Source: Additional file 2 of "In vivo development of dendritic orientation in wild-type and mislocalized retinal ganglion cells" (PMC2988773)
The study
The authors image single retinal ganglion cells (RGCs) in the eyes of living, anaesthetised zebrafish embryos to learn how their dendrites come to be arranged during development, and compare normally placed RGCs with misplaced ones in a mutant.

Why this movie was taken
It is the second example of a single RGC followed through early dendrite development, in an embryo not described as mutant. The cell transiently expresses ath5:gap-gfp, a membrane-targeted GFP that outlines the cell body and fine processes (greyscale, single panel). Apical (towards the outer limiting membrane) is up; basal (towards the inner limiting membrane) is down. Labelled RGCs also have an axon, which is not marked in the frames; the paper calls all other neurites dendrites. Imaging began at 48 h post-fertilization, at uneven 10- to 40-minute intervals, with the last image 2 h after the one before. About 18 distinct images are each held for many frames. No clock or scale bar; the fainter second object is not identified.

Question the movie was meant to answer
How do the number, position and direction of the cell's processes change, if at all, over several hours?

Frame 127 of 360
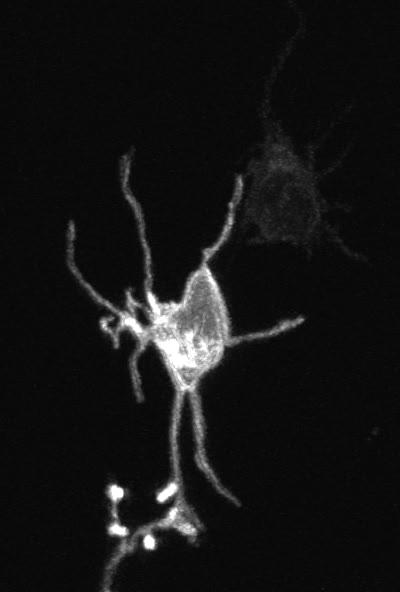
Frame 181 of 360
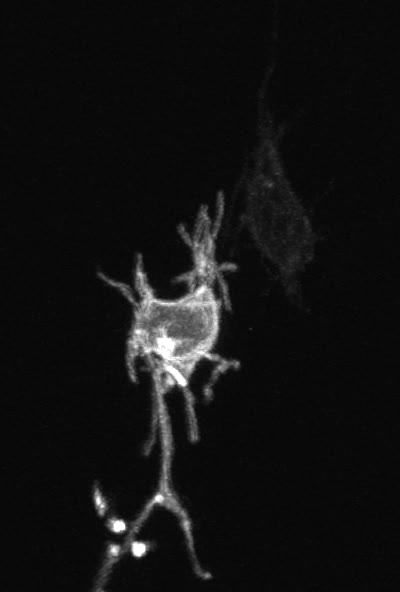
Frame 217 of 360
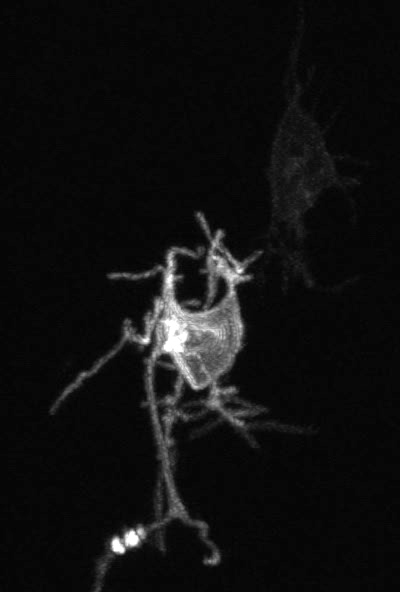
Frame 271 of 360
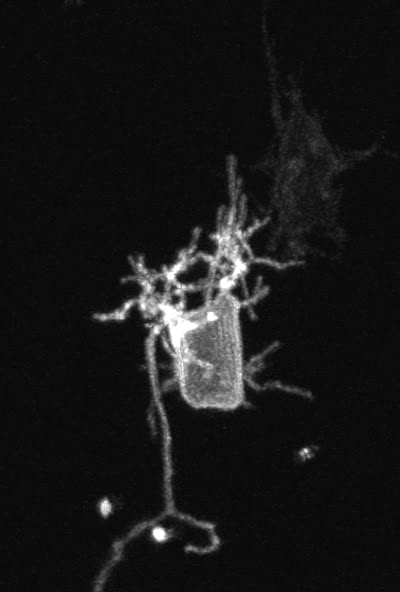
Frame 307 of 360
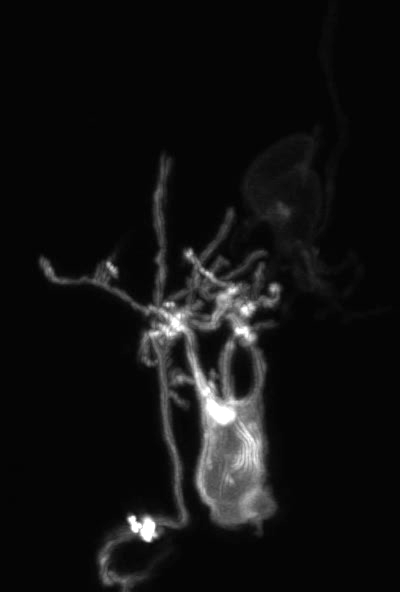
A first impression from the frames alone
A vertebrate neuron apparently takes on a unipolar-like layout, with the axon arising from the dendritic arbor. Seen: by 307 the axon candidate, several long dendrites and a thick stalk to the soma appear to converge on one node well apical to the body, and no other route for the axon to the soma is visible. Established: axons arising from dendrites exist in some vertebrate neurons, and unipolar neurons with a separate soma are common in invertebrates. Inference: axon origin need not be chosen as a dendritic site; it can become one when the soma moves away from the junction. The axon itself is unmarked and overlap in projection is possible.

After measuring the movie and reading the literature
Cell body drops below its axon root
In one young fish retinal nerve cell, the axon first seems to leave the bottom of the cell body, and hours later the body has dropped and the axon appears to hang from the base of the dendrites, although a single flattened image cannot prove that they join there.

Two tests decisive for this claim could not be run: rotating the final stack, and marking the axon's initial segment. One part of the claim also failed: the cell is not unipolar. At least three processes leave the soma in the last image, a stalk and two loop arms of similar width. What remains concerns one cell and one final image.

A ganglion cell normally sends its axon out basally. Here, the last image shows a process of steady brightness climbing from the inner limiting membrane, passing the soma across near-background gaps, and bending into a bright node well apical to the body; a stalk joins node and soma. Cutting the axon just below the node lowers its best connection to the soma from 88 to 60 grey levels. Cutting the stalk instead leaves 86, since the arbor and loop arms also connect, so the test supports attachment to the arbor in projection but not to the stalk alone. A straight node-stalk line dips to 65.8.

In S3's rotation of the frame-127 image and in Fig. 3A, the axon leaves the basal pole. The traced root stays basal through 199 and is on the apical flank at 235. The soma core hardly moves over that step, so soma drop does not explain it; soma rotation, a root hidden by overlapping processes, or a switch of process remain possible. In the final 2 h interval the soma core drops about 106 pixels, roughly 9 um, while root and membrane bend barely move. That step fits a body leaving its axon root behind, an inference I put at about 60%, with projection overlap at about 25%.

The static layout appears clearly in 1 of 5 other movies: Additional file 5, where two mutant cells have author-coloured axons beginning at a dendritic junction, also under rotation. Among cells not described as mutant it is 1 of 3; cell 1 and the biased cell keep basal axons. The change over time is seen in 1 of 2 time-lapse cells.

The passages I read do not mention dendritic axon origin; the paper notes only that axon exit and arbor need not be opposite. Figures 4, 5, 8 and 9 were not opened. Zebrafish studies describe basal sprouting; cultured hippocampal axon-carrying-dendrite neurons form by collateral or bifurcation. What is left as new is a single-cell time course. I score it a new case of a known kind, worth checking in the original stack.

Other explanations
1. Projection overlap (~25%): the axon crosses the node in depth. For: maximum projection, crowded node, no rotation of this image. Against: no other visible route of similar brightness; at 244 the root appears to hook into the apical flank.
2. The stalk's faint side twig is the real root (~5%). For: nears the axon at y ~375. Against: dips to ~46 against ~90 in the axon. The axon would still join the stalk, not the soma.
3. A different process followed after 199-235 (~6%). For: parallel basal processes, the ~60 px root step without soma movement. Against: an ILM bend with bright beads is present throughout.
4. Sick or dying cell (~4%). For: blunt basal bulge, saturated patch. Against: intact fine dendrites; a bright patch also in S1's growing cell.
5. Field drift or splice: disfavoured, as root, bend and neighbour stay nearly fixed.

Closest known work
Nearest opened: PMC2988773 (source). Additional file 5 shows the static layout in two has-mutant RGCs; left as new is a time course in one cell not described as mutant.
PMC11536041 (opened, passages): hippocampal axon-carrying-dendrite neurons in culture share a stem dendrite. Differs: formed by collateral or bifurcation of the precursor neurite.
PMC1636330 (opened, passages): zebrafish RGC axons form at the basal surface before other neurites; no later root shift in passages read.
PMC3087191 (opened, passages): RGC axons sprout from the most basal point in wild type; same caveat.
PMC9159749 (abstract only): axons from dendrites common in non-primate pyramidal cells.
General knowledge, not tested by a tool: cerebellar granule cells drop the soma below an existing axon, leaving a stem.

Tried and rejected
'Unipolar' rejected on process count. The idea that soma drop explains the whole root shift was rejected: the first step occurs with little soma movement. Automatic tracking failed at 217, 271, 307. First soma segmentation included dendrites, replaced in a check. The connectivity threshold could not separate stalk from loop arms. S3 turned out to be the frame-127 state, so it does not test the late node. S6 unclear. Eight literature searches returned no zebrafish RGC paper on dendritic axon origin, which is weak evidence of absence.

